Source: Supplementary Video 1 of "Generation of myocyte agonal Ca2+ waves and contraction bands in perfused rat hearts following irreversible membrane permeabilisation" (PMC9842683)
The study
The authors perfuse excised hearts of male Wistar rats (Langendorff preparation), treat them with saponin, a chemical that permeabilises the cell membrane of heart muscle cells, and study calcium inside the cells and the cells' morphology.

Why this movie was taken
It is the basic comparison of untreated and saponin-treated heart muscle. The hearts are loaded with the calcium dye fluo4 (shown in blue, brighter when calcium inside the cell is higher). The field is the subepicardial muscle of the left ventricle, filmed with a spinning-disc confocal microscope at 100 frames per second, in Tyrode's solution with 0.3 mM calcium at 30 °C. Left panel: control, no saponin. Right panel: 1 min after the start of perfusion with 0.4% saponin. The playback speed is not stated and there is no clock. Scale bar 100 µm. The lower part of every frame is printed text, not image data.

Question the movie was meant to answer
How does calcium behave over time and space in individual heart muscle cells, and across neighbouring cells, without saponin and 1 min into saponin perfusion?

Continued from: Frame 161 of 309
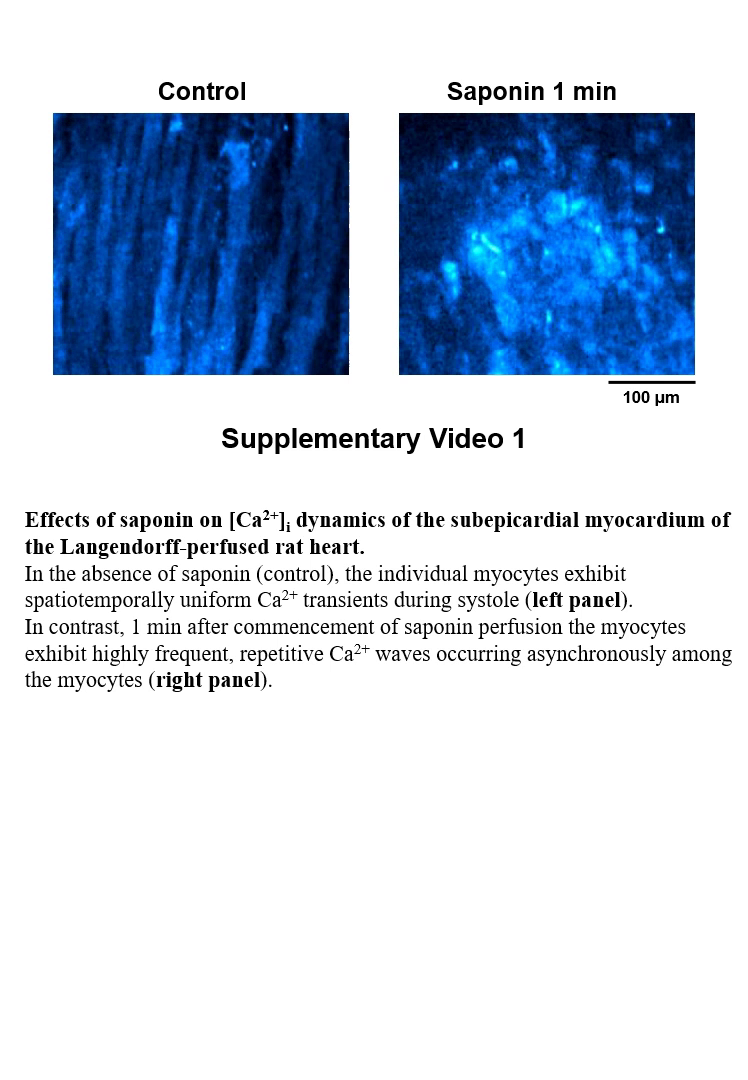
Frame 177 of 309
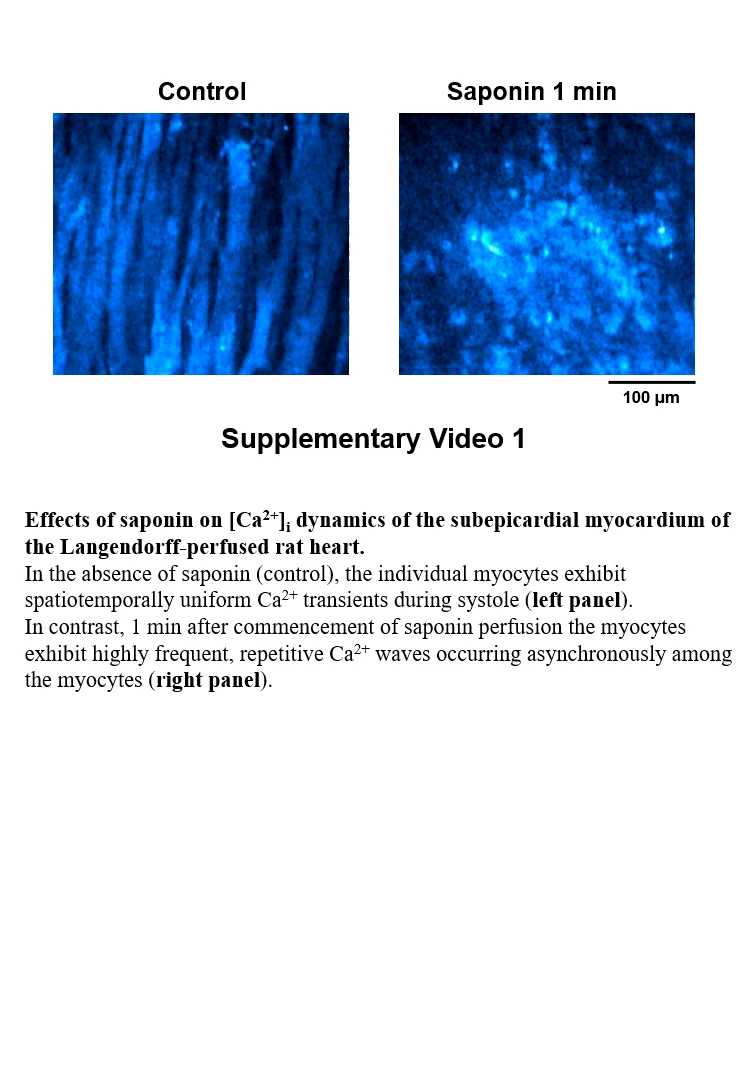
The saponin-treated myocytes send calcium waves along individual cells, out of step with one another. In the cell beside the far flank, the bright zone divides into two fronts that move apart to about 80 µm by frame 175, near 200 µm/s each if no camera frames are skipped, while the middle dims. This is how a wave looks when fresh ryanodine receptors fire ahead of it and refractory receptors, with SERCA, leave lower calcium behind. In the edge cell, the earlier wave's lower front reaches the end of its strand at about frames 175 to 177. On the cell's outer side, a neighbour with a fixed bright spot starts its own two-way wave by frame 169, and the near flank of the central region fires at about frame 169 too. A fixed streak and spot stay bright throughout, so they are more likely trapped dye, damage or lasting overload than waves.

The control myocytes fire together at frame 171 and are falling steeply by 177. This is a replay of the movie's first beat, so it adds no independent beat.

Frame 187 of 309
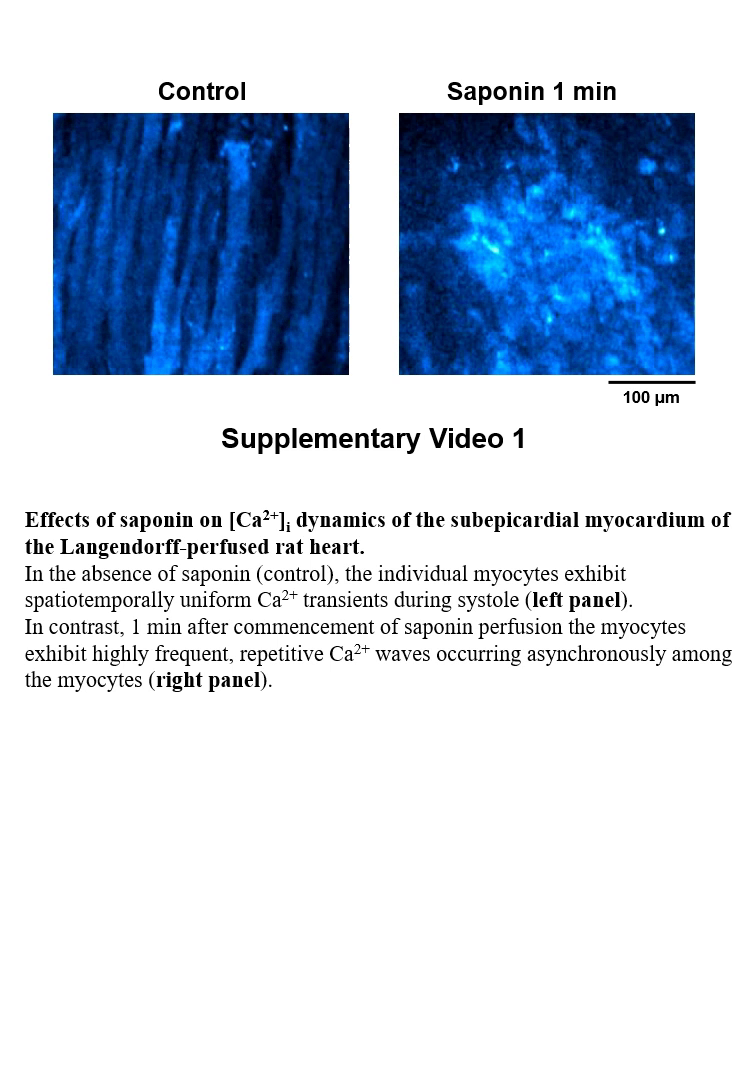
The saponin-treated myocytes go on releasing and clearing calcium on separate schedules. Cells along the upper border fire between about frames 177 and 182, each from its own starting point, with fronts running both ways along the strand. The near flank of the bright central region flares at about frame 180, its third release at intervals of about 11 frames, so SERCA can recharge that SR within roughly 0.1 s if no camera frames are skipped. In the outer neighbour of the edge cell, one front of its wave has reached the lower part of the cell and is fading. A round patch then appears in the edge cell at about frame 186, where its previous wave began or close to it. Such staggered activity fits ryanodine receptors opening independently in cells whose SR is overloaded. The fixed spots only drift slowly, so tissue movement does not explain these flares.

The control myocytes clear the replayed transient together, dimming along whole strands and more slowly after about frame 182. The contrast is mainly one of coordination: the treated cells show no comparable shared decline.

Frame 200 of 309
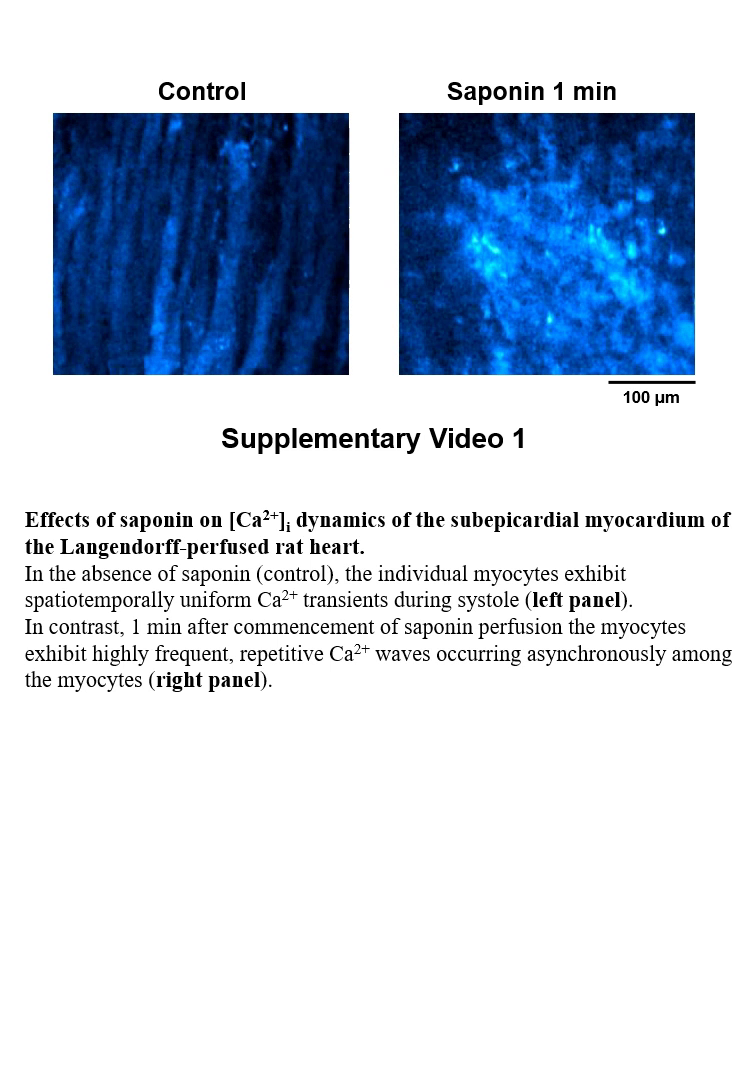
A saponin-treated myocyte shows a complete calcium wave that can be followed along its length. In the edge cell, the round patch of frame 187 widens until about frame 191, then divides into two fronts that move in opposite directions. The lower one is about 35 µm from the origin by frame 200, while the starting point has dimmed. Each place stays bright for only 8 to 9 frames as the front passes, as expected when released calcium opens neighbouring ryanodine receptors in turn and SERCA clears calcium behind. If no camera frames are skipped, the fronts move at about 270 to 300 µm/s. That is fast: about 74 µm/s has been measured in rat myocytes at 30 °C (PMC8706945), so heavy overload or skipped frames may contribute.

The neighbour on the inner side lights up at about frame 193, spreads along its own length and fades by 199, so the first wave does not recruit it at once. The outer neighbour with the fixed bright spot stays quiet in its upper part. The near flank fires again at about frames 191 and 202, still about 11 frames apart.

The control myocytes finish clearing calcium together and remain quiet before the next replayed beat.

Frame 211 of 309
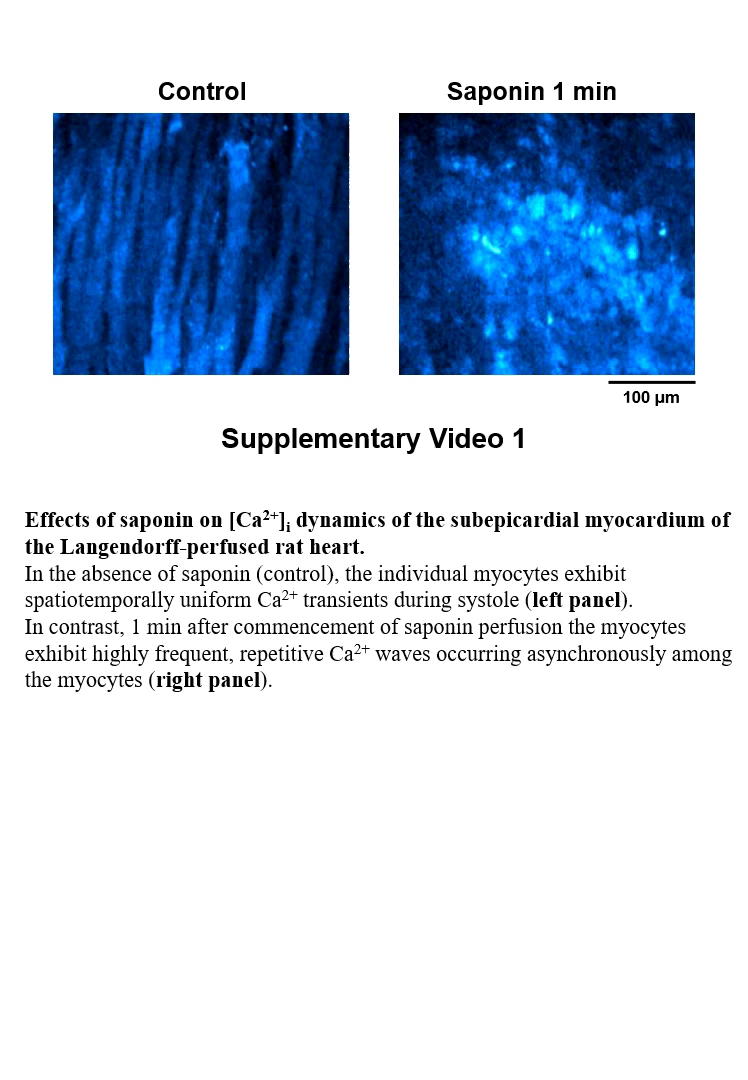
The saponin-treated myocytes along the upper border of the bright central region fire one after another, each on its own clock. Fluo4 builds from about frame 203 on one side, appears in the next cell by 207 and in a third by 209, so by 211 they form a chain of rounded patches. This could suggest a wave handed from cell to cell through gap junctions. But the lag between the second and third cells has changed from one round to the next (about 7, 4, 1 and now 2 frames), which fits chance overlap of independent, frequently firing cells better. Elsewhere, a pair of patches lower in the muscle flares by frame 211, and the edge cell's lower front travels on to about 60 µm from its origin, nearing the end of its strand.

The control myocytes show the replay of their second beat. Nearly all strands brighten at frame 201, then fall steeply by 207 and more slowly afterwards. Their whole field activates in a single frame, whereas each treated cell needs many frames to carry a front along itself, as expected for electrically triggered release rather than local, self-spreading release.

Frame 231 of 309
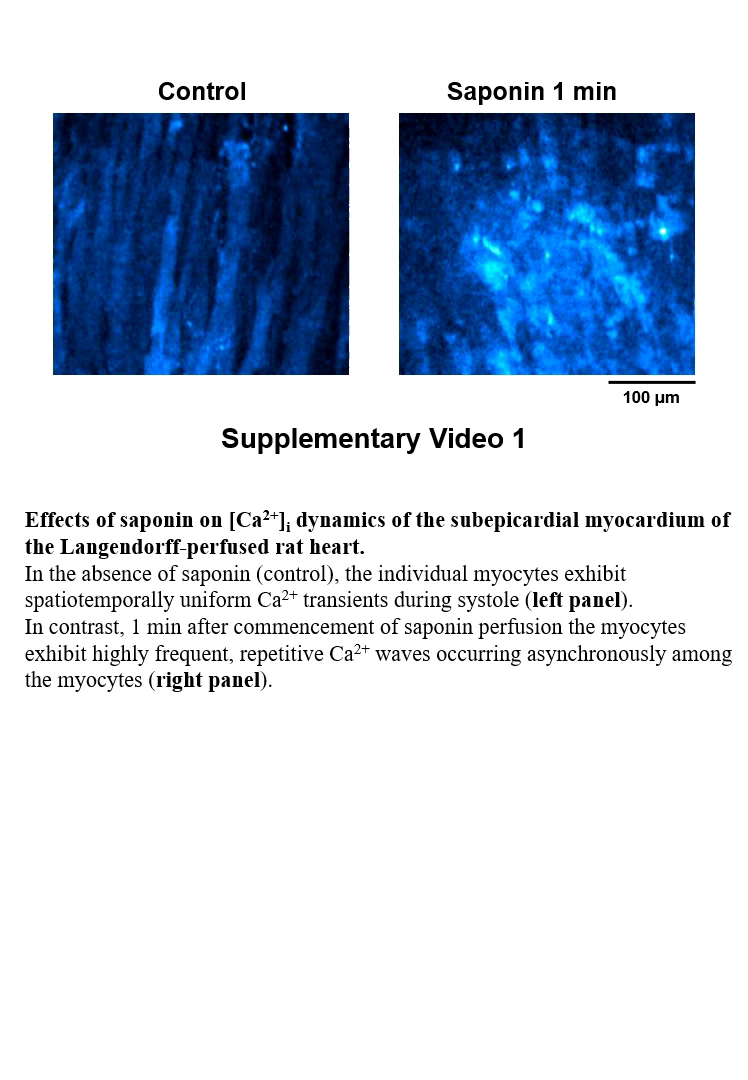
The edge cell of the saponin-treated heart fires again from the same origin. Its first followed wave reaches the end of its strand, about 65 µm away, at about frames 212 to 215 and dies there. A new patch appears at the origin by frame 224, fills a block by 228 and is brighter at its two ends than its middle by 231. Fronts moving both ways from one origin look like this, since ryanodine receptors just behind a front are briefly refractory while SERCA begins clearing calcium. The gap is about 38 frames, so if no camera frames are skipped, this overloaded SR recharges in under 0.4 s. The inner neighbour has already fired at about frames 217 to 222. The outer neighbour starts at its fixed bright spot at about frame 224, some 56 frames after its last wave, and sends fronts both ways. Adjacent cells therefore keep different intervals.

Elsewhere, the lower pair of patches joins into a strand-shaped band by about 218 to 221, then fades. Upper-border cells flare again at about 220 to 225, and the near flank at about 213, 224 and after, still every 11 frames.

The control myocytes simply clear the replayed transient together and remain quiet, with the next beat just due.

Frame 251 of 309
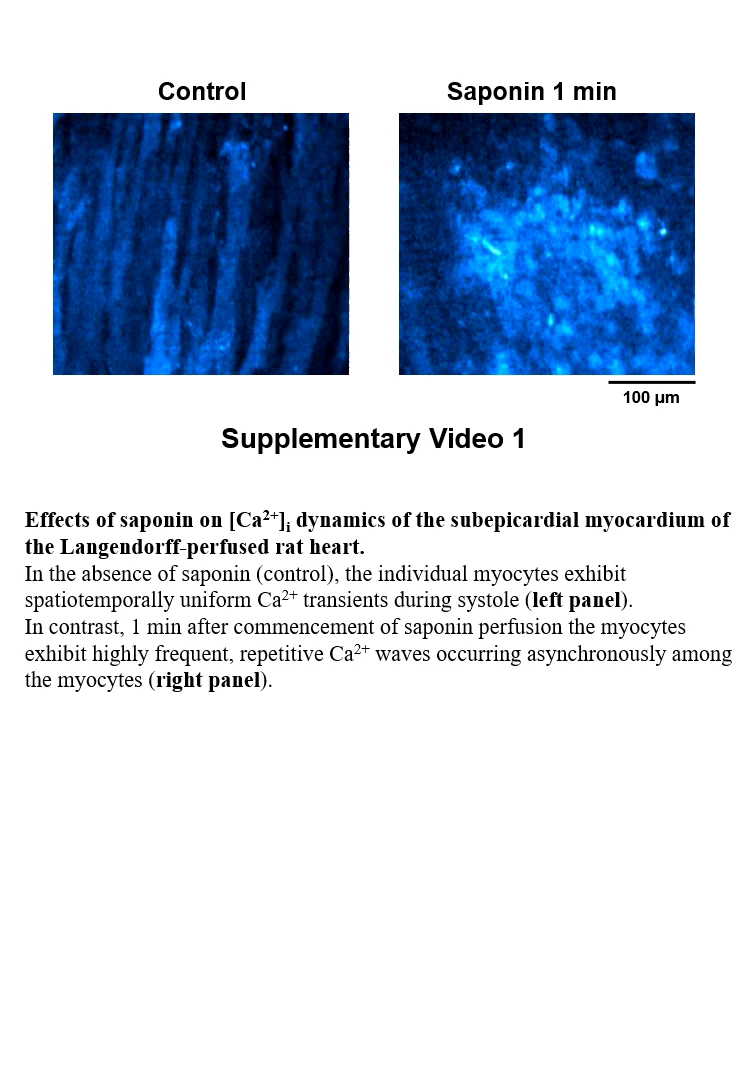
The edge cell of the saponin-treated heart completes its second followed wave and starts a third from the same origin. The two ends seen at frame 231 separate, and the lower front runs steadily to the end of its strand by about frame 250. There it arrives almost together with a front climbing from the muscle on the other side, and the meeting point brightens. A compact patch returns at the origin by about 246 and is still bright at 251. The onsets, near frames 186, 224 and 246, are about 38 and 22 frames apart, so this site fires repeatedly but not regularly. That fits an SR refilling until ryanodine receptors open by chance, rather than pacing.

The outer neighbour loses the halo around its fixed spot because its two fronts run away from it, one upward to about frame 240 and the other downward to about 245; the spot itself stays and is probably not a wave. The upper border lights up again in separate cells from 234 to 238. The near flank fires at about 234 and 246, almost as regularly as before, so irregularity is not shared by all treated cells.

The control myocytes replay their third beat at frame 232 and are clearing calcium together.

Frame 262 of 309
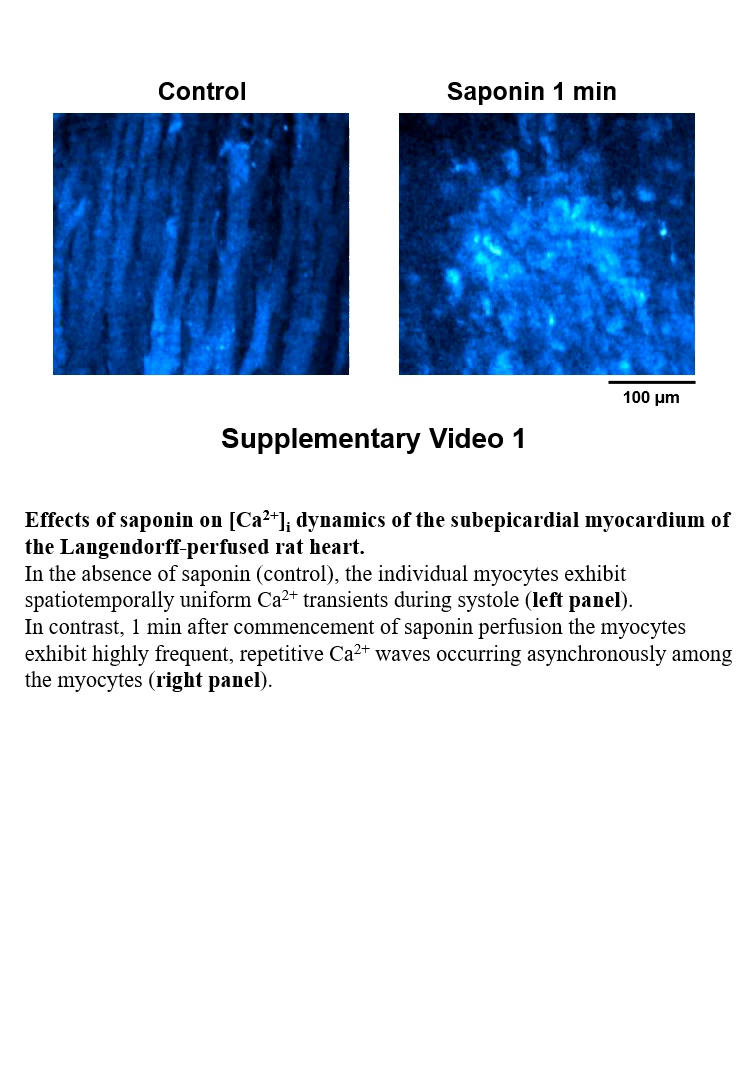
The edge cell of the saponin-treated heart shows its third wave clearly. The compact patch hollows out by frame 253, opens by 255 and separates into two fronts by 257 to 258, while the origin dims. By 262 the lower front lies roughly 35 µm from the start. Each front probably recruits fresh ryanodine receptors, while refractory receptors and SERCA leave lower calcium behind. This wave is slightly slower than the ones before it, about 240 µm/s if no camera frames are skipped. It also followed the shortest pause, about 22 frames, so the SR may have been less fully refilled, though one case cannot show this.

Where the previous lower front met the opposing one, the glow fades by about 257 and neither turns back into the edge cell. A faint signal moves on beyond the strand's end, which could be a crossing or a separate release. Other treated cells follow their own timing. The near flank is strong near 257, the upper border brightens afterwards, and the far-flank cell fires again from about 258, about 100 frames after its first wave and from nearly the same place.

The control myocytes finish relaxing and begin brightening together at 262, in replay of their fourth beat; the treated cells show no matching shared rise.

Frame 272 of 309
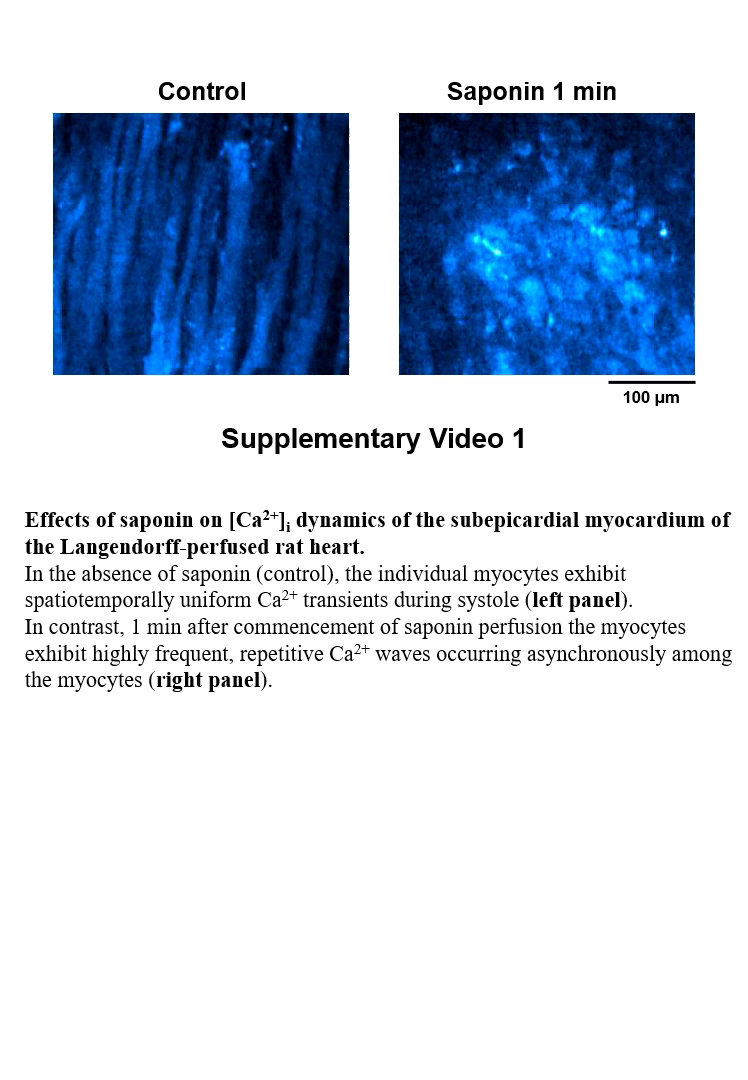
A different saponin-treated myocyte, the inner neighbour of the edge cell, now releases calcium. Its block of fluo4 starts at about frame 264 to 265, fills by 267, lengthens along the cell by 269 to 270 and is largely gone by 272. The edge cell itself has not fired again: at frame 267 its third wave's lower front is still travelling, about 45 µm from the origin and next to the flaring neighbour. The two cells lie side by side yet have no fixed order, since the inner one fired about 8 frames after the edge cell's first wave, before its second, and here about 20 frames after its third. Neighbours therefore seem to trigger themselves rather than each other.

Other treated cells stay out of step. The far-flank cell carries two fronts away from its origin, the near flank fires at about 267 and patches below the centre strengthen by 269 to 272. The fixed streak persists, unlike these transient releases.

The control myocytes peak together near 263 to 264, drop sharply by 267 and then clear calcium more slowly, as in their earlier fourth beat. Their beat does not coincide with any shared rise in the treated heart, whose cells turn over calcium repeatedly but without common timing.

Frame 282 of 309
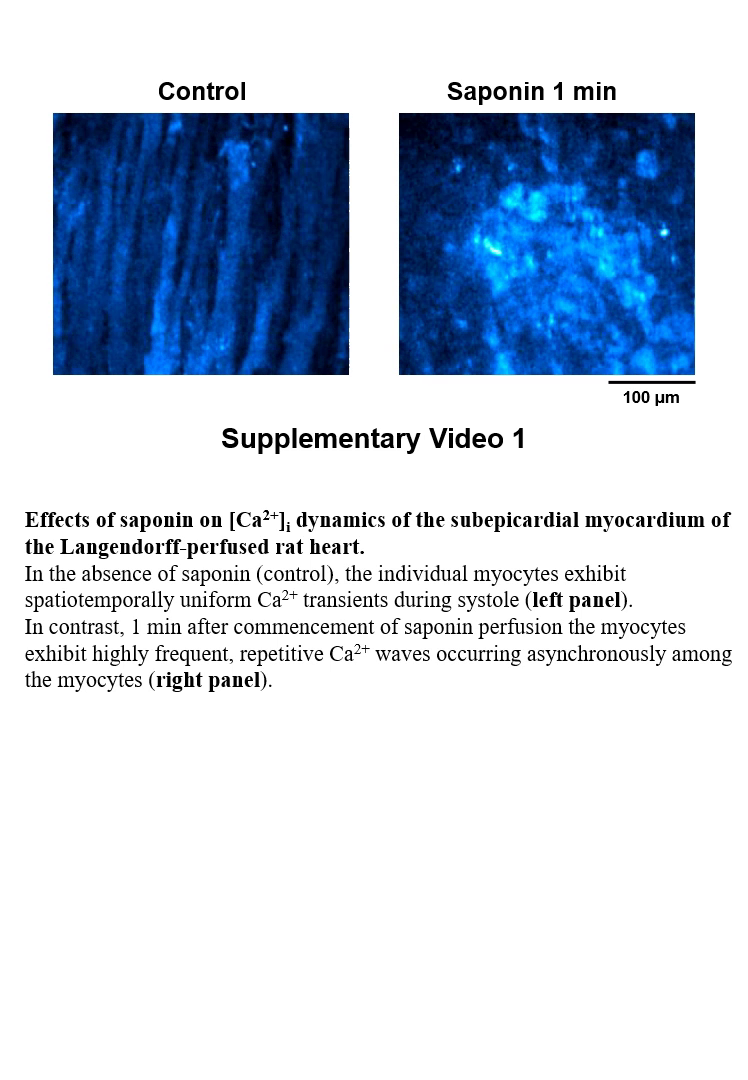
The edge cell of the saponin-treated heart fires again once its third wave has run out. That wave's lower front reaches the end of its strand at about frame 275 and stops, this time with no opposing front arriving to meet it. Collision with another wave is therefore not needed to stop it, and the strand's end, perhaps an intercalated disc, is the likelier barrier. A small patch appears at the origin by frame 277 to 278 and widens into a compact round one by 282, as an early wave does when ryanodine receptors recruit their neighbours. The pause since the last onset is about 31 frames, within the range already seen.

Along the upper border of the bright central region, the patches bright at frame 274 weaken. A spot lights up at one side of them by about 277, joined by a second about 30 µm away by 279, and both enlarge to 282. They lie side by side across the strands, each extending along its own strand, so two neighbouring cells probably fire close together by chance rather than one wave passing between them.

The control myocytes are in the slow tail of calcium removal, dimming together with no release between beats.

